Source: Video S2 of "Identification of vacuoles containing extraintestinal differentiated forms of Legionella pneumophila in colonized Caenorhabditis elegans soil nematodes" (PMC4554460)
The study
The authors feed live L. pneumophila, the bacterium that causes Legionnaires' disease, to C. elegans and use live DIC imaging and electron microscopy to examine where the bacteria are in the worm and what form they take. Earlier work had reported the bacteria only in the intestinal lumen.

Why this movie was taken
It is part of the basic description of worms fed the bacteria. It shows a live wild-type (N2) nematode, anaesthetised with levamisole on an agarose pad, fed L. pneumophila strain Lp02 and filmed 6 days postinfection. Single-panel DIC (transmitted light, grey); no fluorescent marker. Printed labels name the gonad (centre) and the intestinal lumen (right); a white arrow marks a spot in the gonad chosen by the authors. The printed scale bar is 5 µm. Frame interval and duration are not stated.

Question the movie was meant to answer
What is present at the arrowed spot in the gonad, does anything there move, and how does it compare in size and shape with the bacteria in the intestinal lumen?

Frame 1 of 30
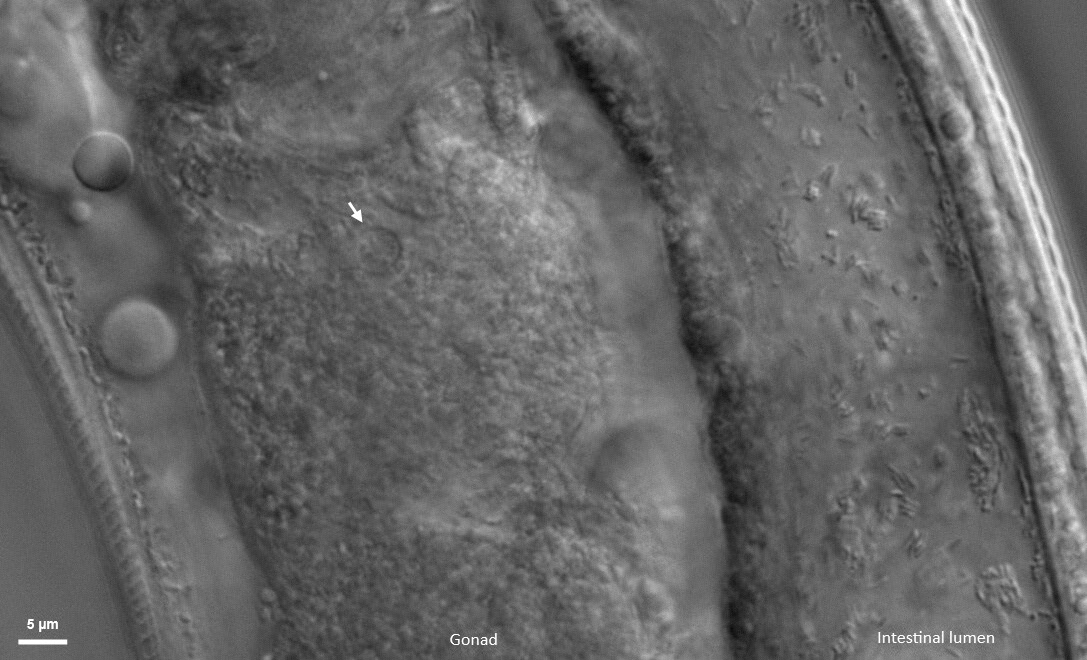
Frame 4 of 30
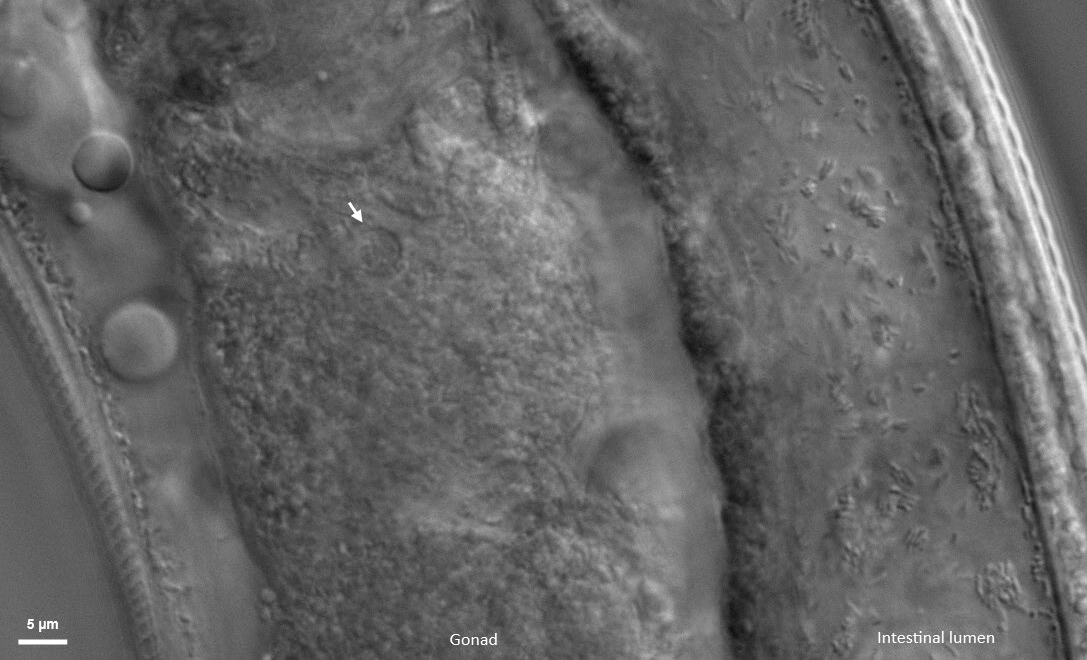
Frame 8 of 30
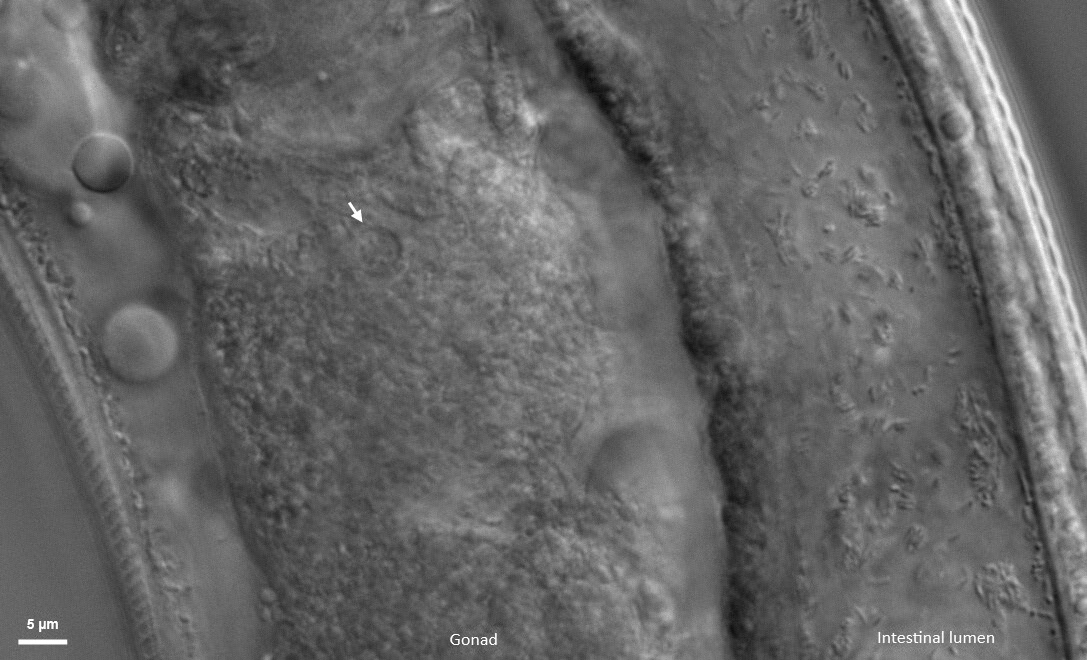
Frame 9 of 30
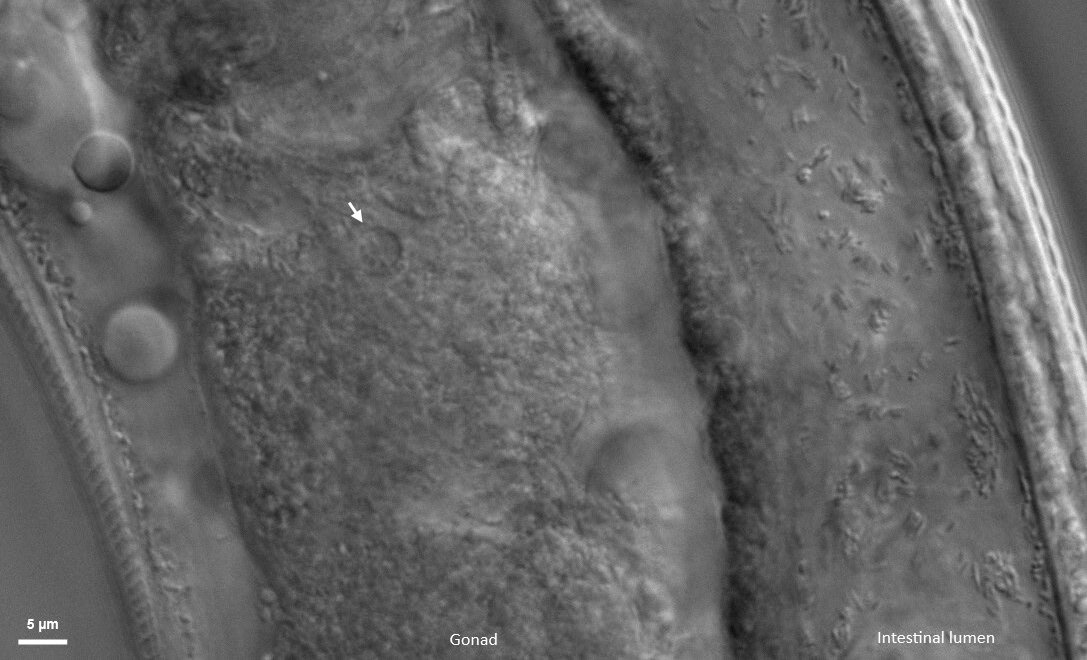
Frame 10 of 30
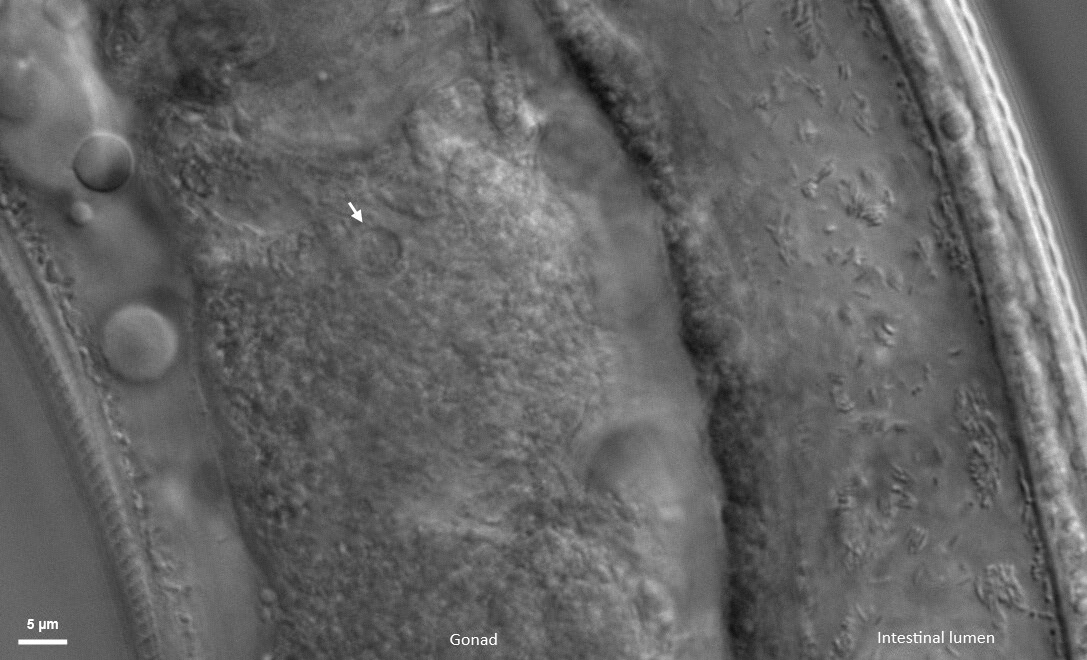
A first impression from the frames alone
Loose particles in a fluid pocket set in cytoplasm whose granules are nearly frozen. Seen: small round bodies rearrange in every frame inside a fixed rim, while granules just outside and across the gonad barely change. Inference: the pocket holds low-viscosity fluid, whereas the surrounding material is crowded or gel-like and its granules are held. Granules in a lysed cell would often be free to jiggle, so this contrast argues against general liquefaction around the vacuole. It fits a membrane-bound niche in tissue that is still structurally intact. Coccoid Legionella are the likeliest contents, but moving host granules are not excluded.

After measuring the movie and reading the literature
Moving bodies in a vacuole, still gonad around
In one worm fed Legionella, a vacuole about 4 µm wide in the gonad holds several tiny bodies that change position in every frame while the granules around it stay almost still; the authors already describe this vacuole as filled with motile round bacteria.

What could not be tested comes first: this worm carries no bacterial label or viability dye, there is no age-matched uninfected movie, and the frame interval is unknown.

The first reader saw loose bodies moving inside a fixed compartment while gonad granules stayed put. For this one pocket in one movie, the pixels confirm it. None of 404 same-size gonad discs varies as much as the pocket. Variation drops steeply near the rim, the rim holds to about 19 nm, and the contents are rearranged within one to three frames. Granules elsewhere shift relative to one another by about 20-30 nm over 28 frames, and synthetic jiggle of 50 nm would have been detected. Drift and repeated frames do not explain this. One correction: a second, smaller moving spot lies unarrowed to the upper right.

The likeliest explanation is the authors' own, a Legionella-containing vacuole. In Video S5, moving bodies recur in similar vacuoles, but a moving green spot appears in only 2 of the 6 I checked. The authors attribute the dark ones to dormancy. The paper adds dependence on live bacteria with a working secretion system and a bounded vacuole in a gonad cell by electron microscopy. An engulfed germ-cell corpse with tumbling debris is the main rival and is not excluded here.

The physical inference is only partly supported. Bodies are free to move and the surrounding granules are held, so gross liquefaction around this vacuole is unlikely. Low viscosity is inferred, not measured, and swimming cannot be separated from Brownian motion. Stillness does not prove structurally intact tissue. Nor does it generalise: only 1 of 4 S5 surround regions is equally still, and after 20 frames only 2 of 4 S5 vacuoles stand clearly apart from their surroundings. Uninfected oocyte granules change more (correlation 0.69-0.90 after 10 frames against 0.99 here), but that movie drifts and even its cuticle decorrelates, so stiffened gonad is only a weak possibility.

The paper states that the vacuole holds motile coccoid bacteria and draws the bacteria-versus-cytoplasm contrast for amoebae. What is left as new is a measurement in one gonad. The observation is sound and largely already described. Timed filming of age-matched infected and uninfected gonads, with a bacterial label and a viability dye, would settle the rest.

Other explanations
1. Engulfed germ-cell corpse or degradative vacuole with tumbling debris, about 13%. For: similar size expected (established knowledge); the paper reports raised germline apoptosis (Fig. 6 caption); 4 of 6 S5 vacuoles lack convincing green; membrane whorls in the TEM vacuole. Against: moving green spots in 2 of 6 S5 vacuoles; reported dependence on live, Dot/Icm-competent bacteria. Not tested in this worm.
2. Yolk or lipid bodies in a fluid vacuole unrelated to bacteria, about 6%. Against: reported absence in controls, but those data are not shown and S6 is a young adult.
3. Drift, focus or compression artefact, under 1%. Against: checks.
4. Stillness of the surround is itself abnormal (gelled or dying gonad), about 10%, compatible with the best explanation. For: S6 uninfected oocyte pattern correlation 0.69 and 0.90 in two regions after 10 frames against 0.99 here. Against: S6 drifts 2.4 px, its cuticle, which should be static, also falls to 0.846 at 10 frames, and age, pixel size and perhaps interval differ; in S5 3 of 4 infected regions are more mobile.

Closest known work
PMC4554460 (source, opened: passages, 4 figures, movies): nearest. Same vacuole, contents and motility; the bacteria-versus-cytoplasm speed contrast is stated for amoebae. Left as new: only the measured contrast with granules in this one gonad.
PMC10056204 (opened, passages): cites the source for gonadal L. pneumophila; no motion data in passages found.
PMC5840211 (opened, passages): Legionella in amoebae, expelled vesicles filled with bacteria; nothing on viscosity or Brownian motion in passages found.
PMC5955191 (search result only): bacteria become motile in the transmissive phase. PMC3777869 (search result only): motility of the whole vacuole.

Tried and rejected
Viscosity or diffusion estimate: no frame interval, and bodies rearrange within about one frame. Infected versus uninfected granule comparison: S6 drifts, repeats each frame about six times, its cuticle decorrelates too, and long-lag registration failed in several regions. Arrowed pocket as the only moving spot: rejected. Raw frame correlation as the sole measure: does not separate low-contrast discs. Particle footprint as proof of coccoid shape: near resolution. Two runs stopped on a library argument and were redone (then 23, 24).

